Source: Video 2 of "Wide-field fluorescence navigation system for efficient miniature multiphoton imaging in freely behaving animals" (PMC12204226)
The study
The authors build a one-photon wide-field microscope for finding a target region through a cranial window, then switch to a head-mounted miniature two- or three-photon microscope to image the mouse brain.

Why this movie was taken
It tests the two-photon workflow in a freely moving C57BL/6 mouse. Viruses were injected into primary motor cortex (M1). GCaMP6s (green, 920 nm excitation) reports neuronal calcium; mCherry (red, 1030 nm) shows neuronal morphology. Top left: behaviour camera view of the mouse in a box (60-cm social behavior box in the paper, open-field exploring in the supplement); the two dark round objects in the corners are not identified. Bottom left: merged two-photon image, with numbered cells (1-10 white, 11-20 yellow); scale bar 80 µm. Right: traces of these 20 cells, 1-10 green (GCaMP6s) and 11-20 red (mCherry); scale bars 500% ΔF/F and 20 s. Full traces are drawn throughout; a moving white line marks the current time. Imaging 9.8 Hz, played at 3x; the clock runs from 0 to about 34 s.

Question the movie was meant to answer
What do the green and red signals of individual M1 neurons, and the image itself, do over time while the mouse moves freely?

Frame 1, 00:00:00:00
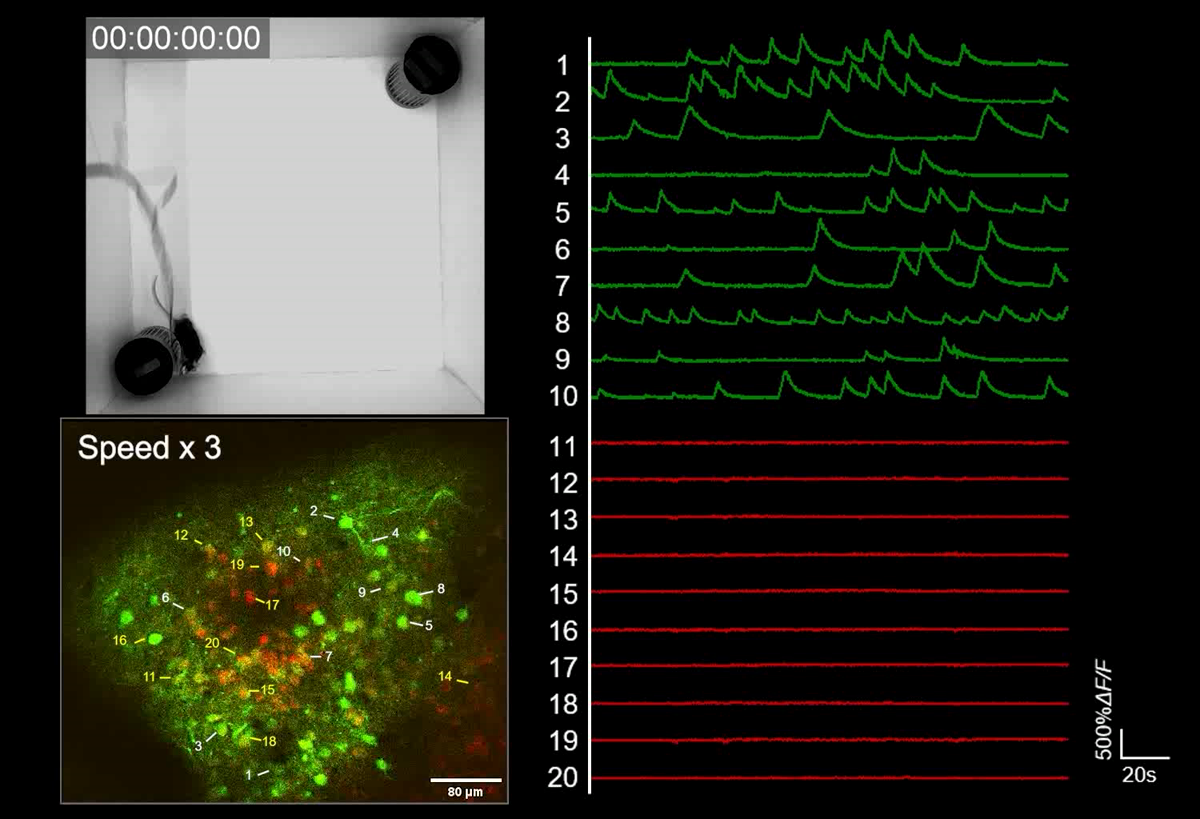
Neurons of primary motor cortex, which helps plan and drive limb and body movements, are being watched here in a mouse free to move. When a neuron fires, voltage-gated channels admit calcium, which binds GCaMP6s and brightens it; the signal then fades over a second or more as calcium is cleared, so each transient summarises a burst rather than single spikes. mCherry does not sense calcium, so its steadiness tests whether brain motion or focus shifts could mimic activity.

At time zero the mouse is tucked against the object in one corner, tethered by the cable. GCaMP6s fills many somata and the fine neurites between them, while mCherry cells cluster centrally; overlapping signal suggests that some neurons carry both proteins, probably because viral uptake varied from cell to cell. Cells 2, 5 and 8 are bright, whereas cell 1 is barely visible, but one frame cannot separate calcium level from expression level.

The pre-drawn traces show cells 1-10 producing separate transients, often several hundred percent ΔF/F, with cell 8 firing small, frequent events and cell 4 mostly silent until past the midpoint. Cells 11-20 stay nearly flat in mCherry. The question now is whether the image holds still, and individual neurons brighten, as the mouse moves.

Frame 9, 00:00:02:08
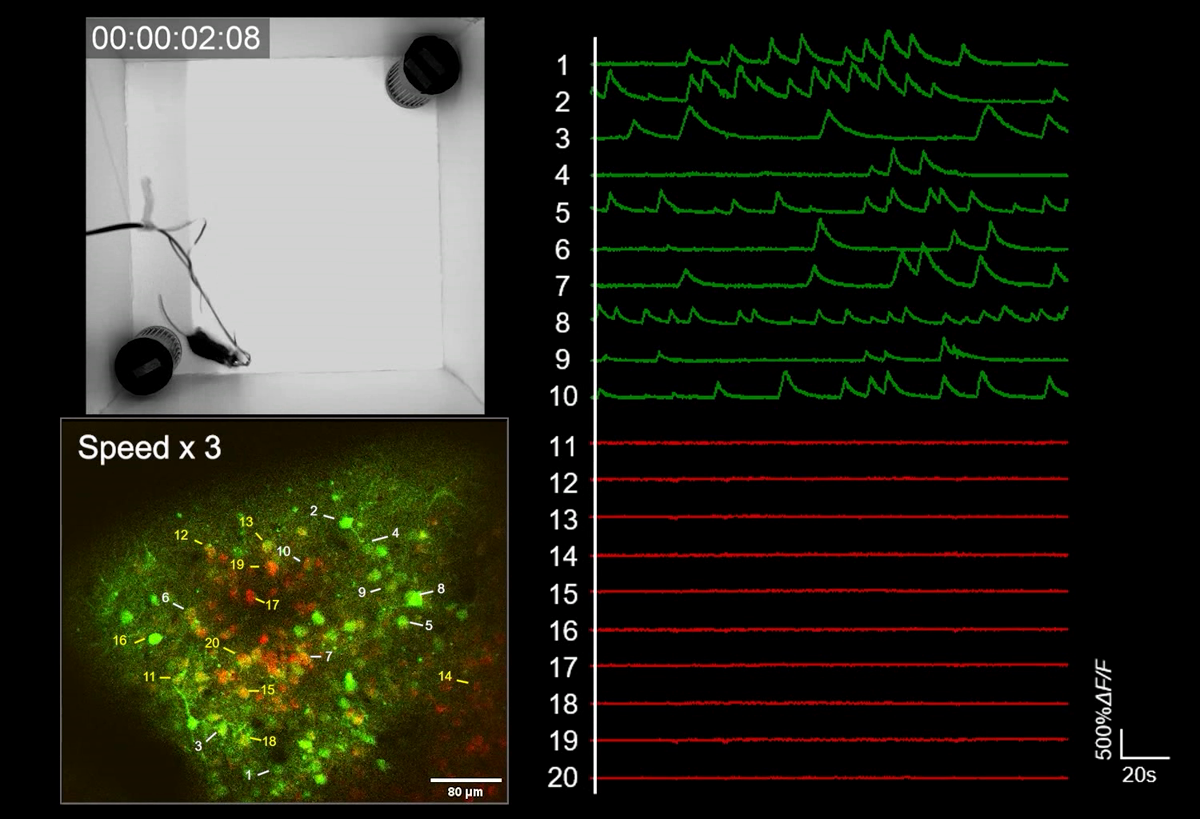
The mouse leaves its refuge and starts to explore: it stays pressed beside the corner object for more than a second, then turns and steps away along the wall, head leading and tail behind. Mice usually keep to walls in an open box. M1 probably contributes to the turning and stepping, but one movement cannot tie any cell to it.

A few neurons change while most stay the same. Near cells 11 and 3, a soma and the thin process rising from it now stand out clearly, as if calcium rose in both the cell body and its dendrite. At the opposite edge, the long neurites beyond cells 2 and 4 have dimmed, probably as calcium was cleared. Cell 8 stays bright, near one of its small early transients.

mCherry cells keep their positions and brightness through the turn, so sideways brain motion is small. A slight local focus shift could still affect such thin neurites.

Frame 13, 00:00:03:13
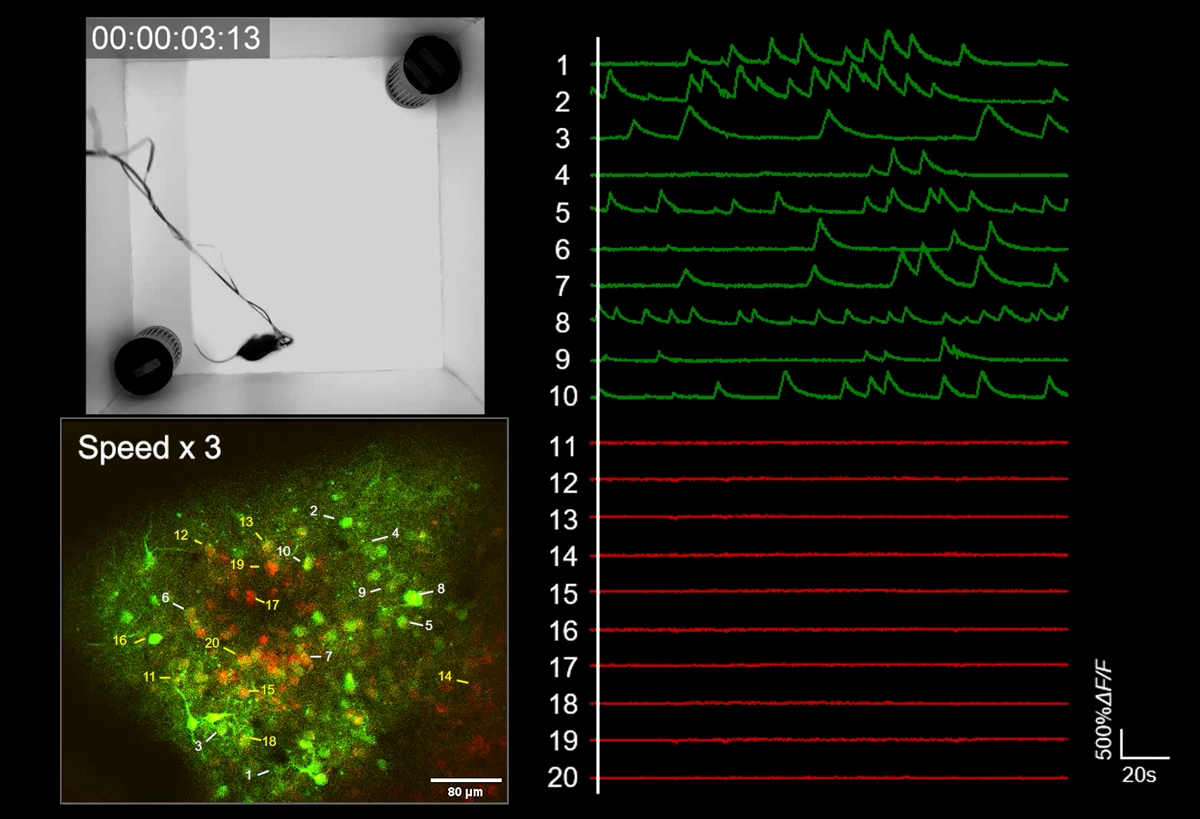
More M1 neurons raise their calcium as the mouse swings its head away from the wall and steps toward the open floor. They do so one after another. The neuron at the tissue edge between cells 12 and 16 brightens first, soma and branches together, while the head is still at the wall. A soma and dendrites beside cell 3 and a soma at cell 10's marker follow within a fraction of a second, then a cluster beside cell 1, and a fine neurite above cell 4 emerges late.

Cell 8 also fires one of its small transients here, and its trace peaks near 3 s. Cell 2 instead eases down from an earlier burst. Those that brighten early are still bright at the end, as expected of GCaMP6s, whose slow calcium release outlasts spikes.

The staggered order and the opposite change in cell 2 suggest separate bursts rather than a whole-field focus shift, and the mCherry cells stay put. Cell 3's own trace is flat here, so its neighbours are probably the active ones. The timing fits motor recruitment, but sensory input or arousal could also drive it.

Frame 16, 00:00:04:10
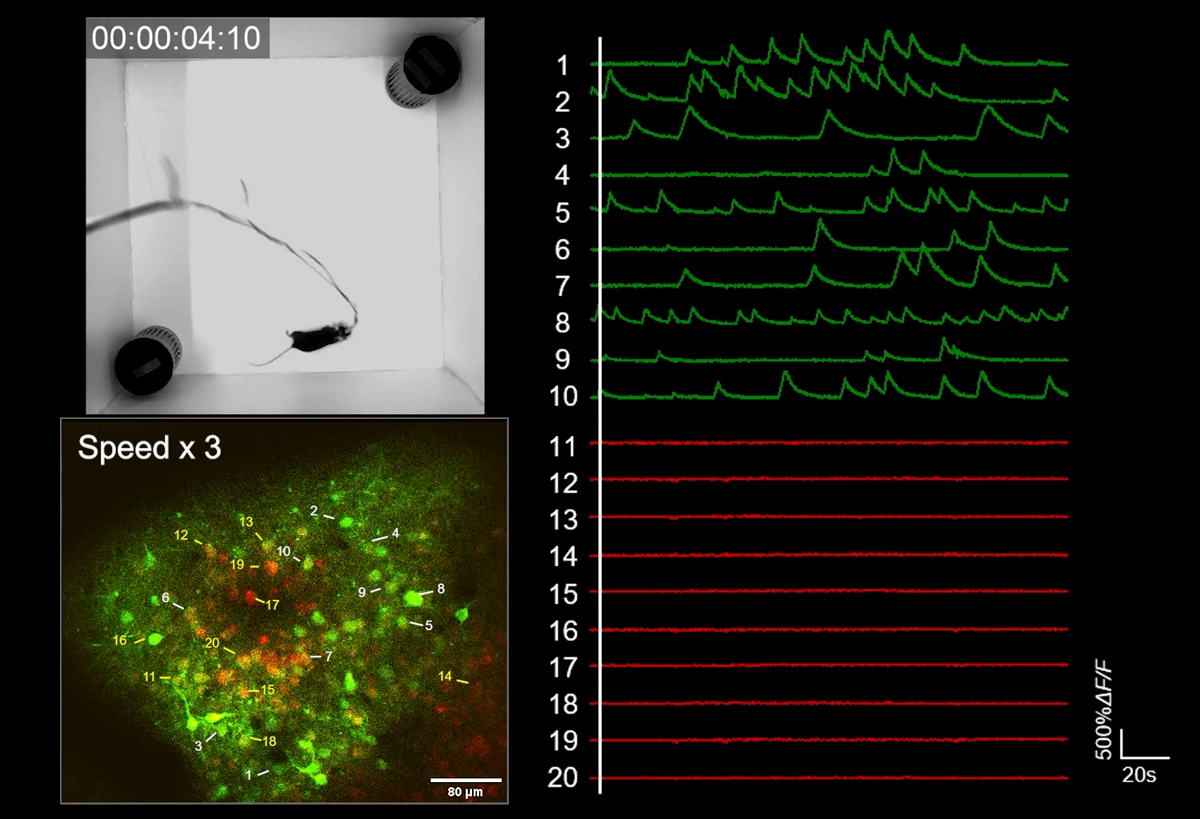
Activity shifts to another M1 neuron as the mouse walks roughly parallel to the wall rather than heading for the centre, then slows. An unnumbered soma just beyond cells 5 and 8, barely visible before, emerges late in the walk and is bright with a short process by the end. Firing has probably let calcium into this cell. Cells 5 and 8 stay steady beside it, so a focus shift is a less likely cause.

The neuron between cells 12 and 16 meanwhile dims, its branches more obviously than its soma, as does the fine neurite above cell 4. They are probably clearing calcium, and thin processes, with more membrane per volume, can clear it faster. Neurons near cells 3 and 1 remain bright, still within GCaMP6s's slow decay or still firing.

mCherry cells hold position as the tether swings, so the head mount stays stable during walking. The new cell's onset near the slowing could be coincidence.

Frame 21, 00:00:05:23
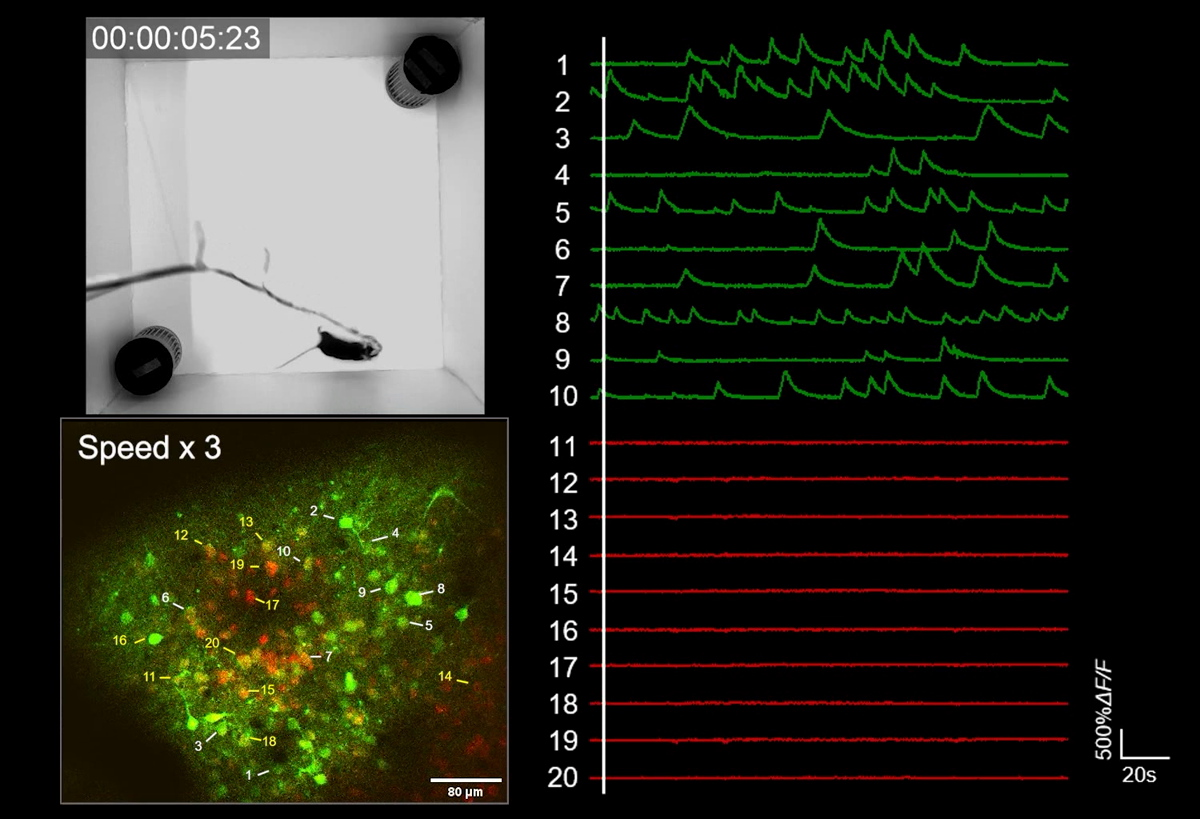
Cell 2 starts a calcium transient as the mouse probes the wall and turns back along it. The animal first swings its nose to the wall, then realigns its body beside it and edges forward. Cell 2 brightens around the turn back, and a branching process between it and cell 4 fills in. Cell 2's trace climbs at the same time while cell 4's stays flat, so the process probably belongs to cell 2. Cell 9 also brightens modestly.

A curved neurite at the tissue edge beyond cell 4 appears last, with no obvious active soma. It may belong to a neuron whose body lies outside the focal plane.

Other neurons are clearing calcium from earlier bursts: the soma at cell 10 dims as its trace falls, and processes near cells 1 and 3 fade more than their somata. These opposite changes beside steady mCherry cells argue against a whole-field focus shift. Activity has passed to a different subset, but one turn cannot show that cell 2 encodes turning.

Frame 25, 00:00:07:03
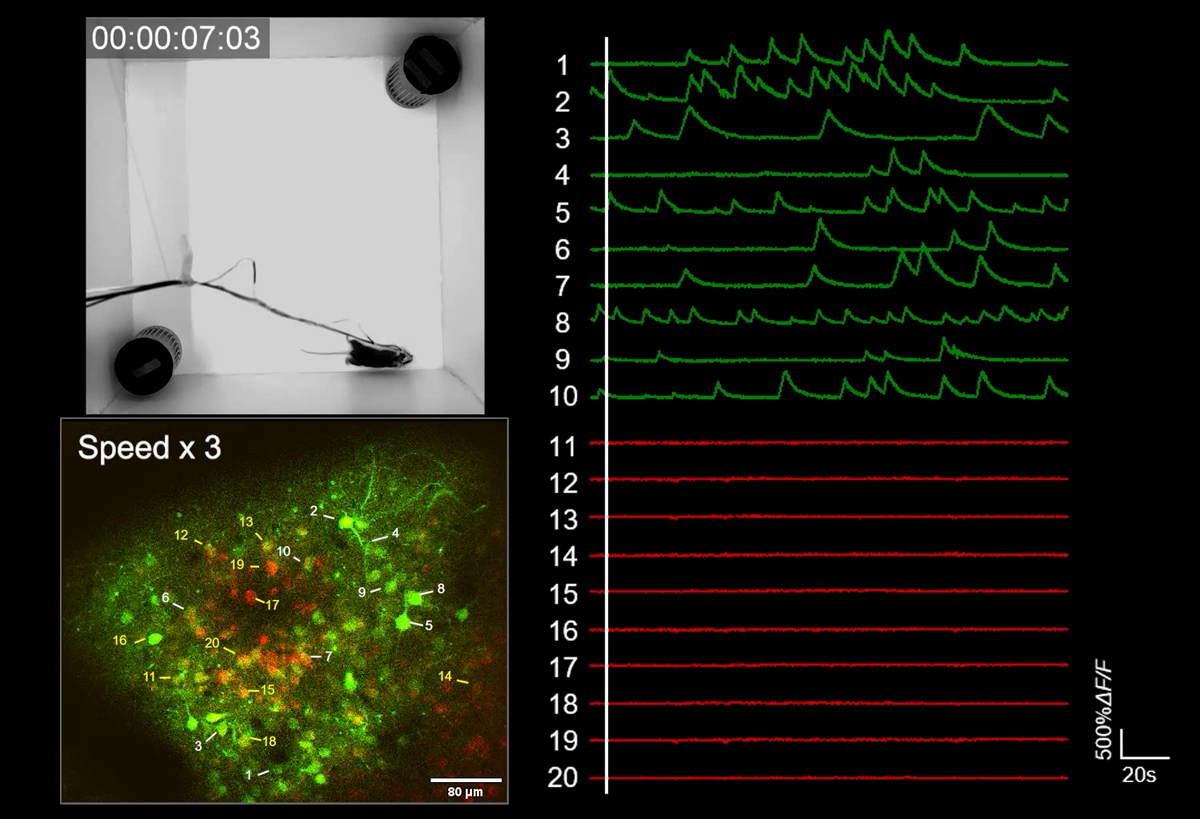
Cell 2's calcium transient spreads to a bright dendritic arbor, and two more neurons join it, as the mouse walks along the wall toward the next corner. Cell 2's soma and the process running toward cell 4 brighten first. The soma immediately beside cell 2 then rises as well, lagging it slightly. Fine branches emerge beyond this pair, and a long one extends to the tissue edge, so the arbor could belong to either cell. In other cortical neurons, spikes travelling back into dendrites open calcium channels there, so firing probably lights these branches too, although local synaptic input could add to it.

Cell 5 is dim at first, starts to rise as the mouse briefly angles its head to the wall, and brightens sharply as it straightens out, with a short process toward cell 8. Cell 8 barely changes beside it, and the traces of cells 2 and 5 both climb, so these are separate neurons firing.

The curved neurite beyond cell 4 fades slightly while these branches brighten, which supports a different parent cell. mCherry cells hold their position and brightness, making brain motion an unlikely cause. The staggered onsets during continued walking do not show what any of these neurons encodes.

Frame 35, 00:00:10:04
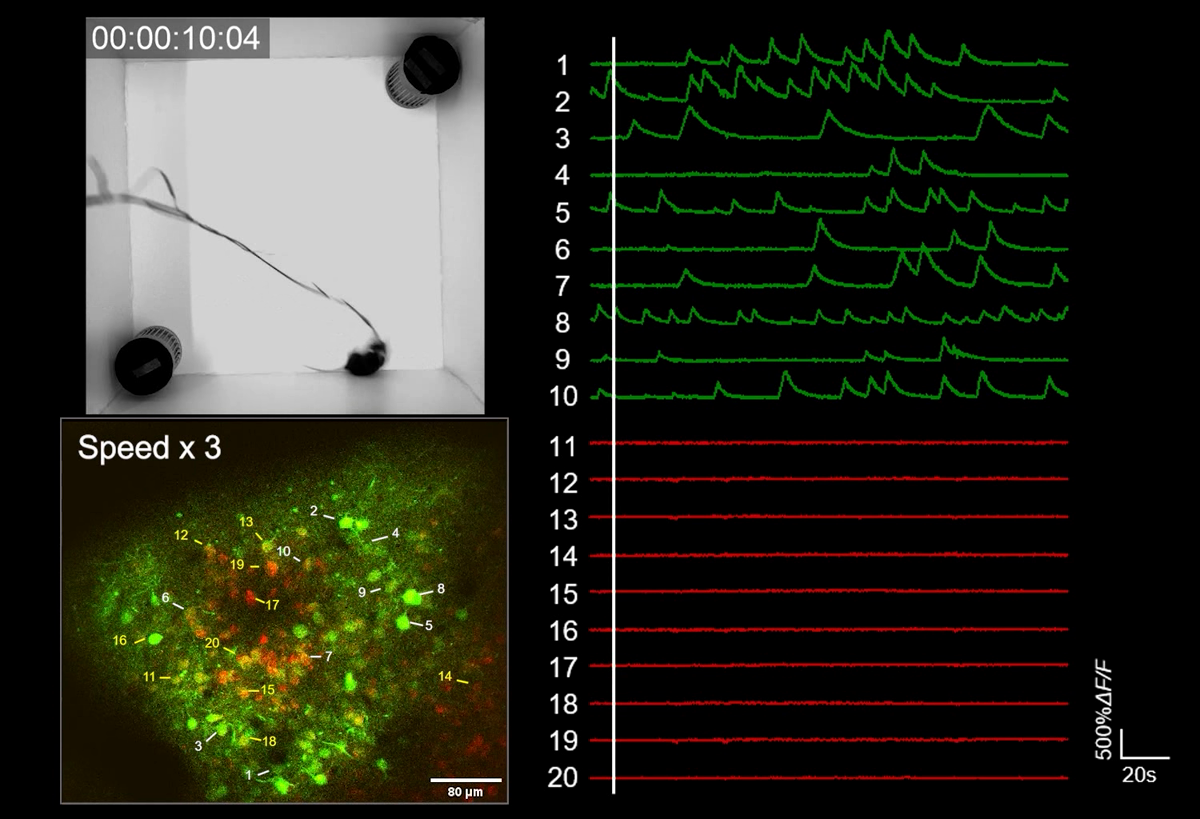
The transients of cell 2 and its close neighbour pass their peaks as the mouse nears the corner, briefly angles its head inward, and then turns sharply away from the wall into a compact posture. The long branch to the tissue edge loses most of its signal within about 1.5 s, while cell 2's soma is still near its peak, as expected if thin processes clear calcium faster. The thicker process toward cell 4 fades more slowly, roughly in step with the soma. Cell 2 still looks fully bright only because it exceeds the display range; its trace is already falling. Two adjacent somata now stand apart at its marker, and the neighbour peaks slightly later, so either could own the long branch.

Cell 5's short process also disappears as its trace falls, whereas cell 8 starts another small transient.

Other neurons take over. A fan of fine branches between cells 12 and 16 fills in around mid-interval, before the sharp turn. The soma that was active there earlier stays dim, so these branches probably belong to another cell. A soma beside cell 1 is bright by the end; cell 1's own trace is flat, so this is probably a neighbour. mCherry cells hold position and brightness even through the turn, so focus loss is unlikely to explain the fading.

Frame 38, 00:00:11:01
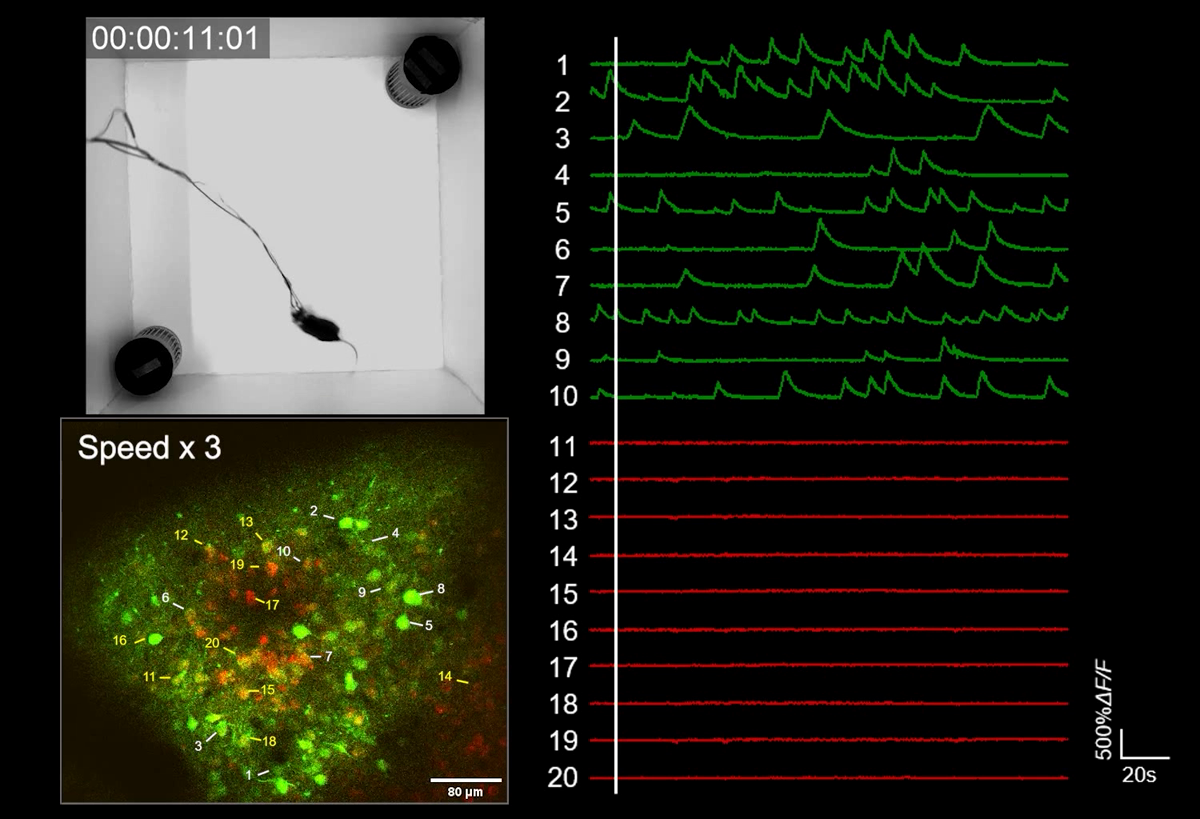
The mouse leaves the wall for open floor while one M1 burst winds down and other neurons become active. Still compact at the wall, the animal pivots head first toward the interior, then stretches out and walks diagonally across the floor. Turning and stepping of this kind normally engage M1, along with brainstem and spinal circuits.

The fan of branches between cells 12 and 16 loses much of the signal that built up before the turn, while the soma at cell 16's marker stays bright. A process between cells 3 and 18 eases down as well, though the somata beside it barely change. Calcium is probably being pumped out of these thin branches as firing eases.

Cell 8 meanwhile tops out a small transient, as its trace peaks. A soma just above cell 7, already rising at the turn, is fully bright by the time the mouse is walking. Cell 7's own trace is flat, so this is probably an unnumbered neighbour.

Cell 2 still looks bright because it exceeds the display range, but its trace is falling. mCherry cells hold position throughout, so the opposite changes are probably real, but one turn cannot link them to movement.

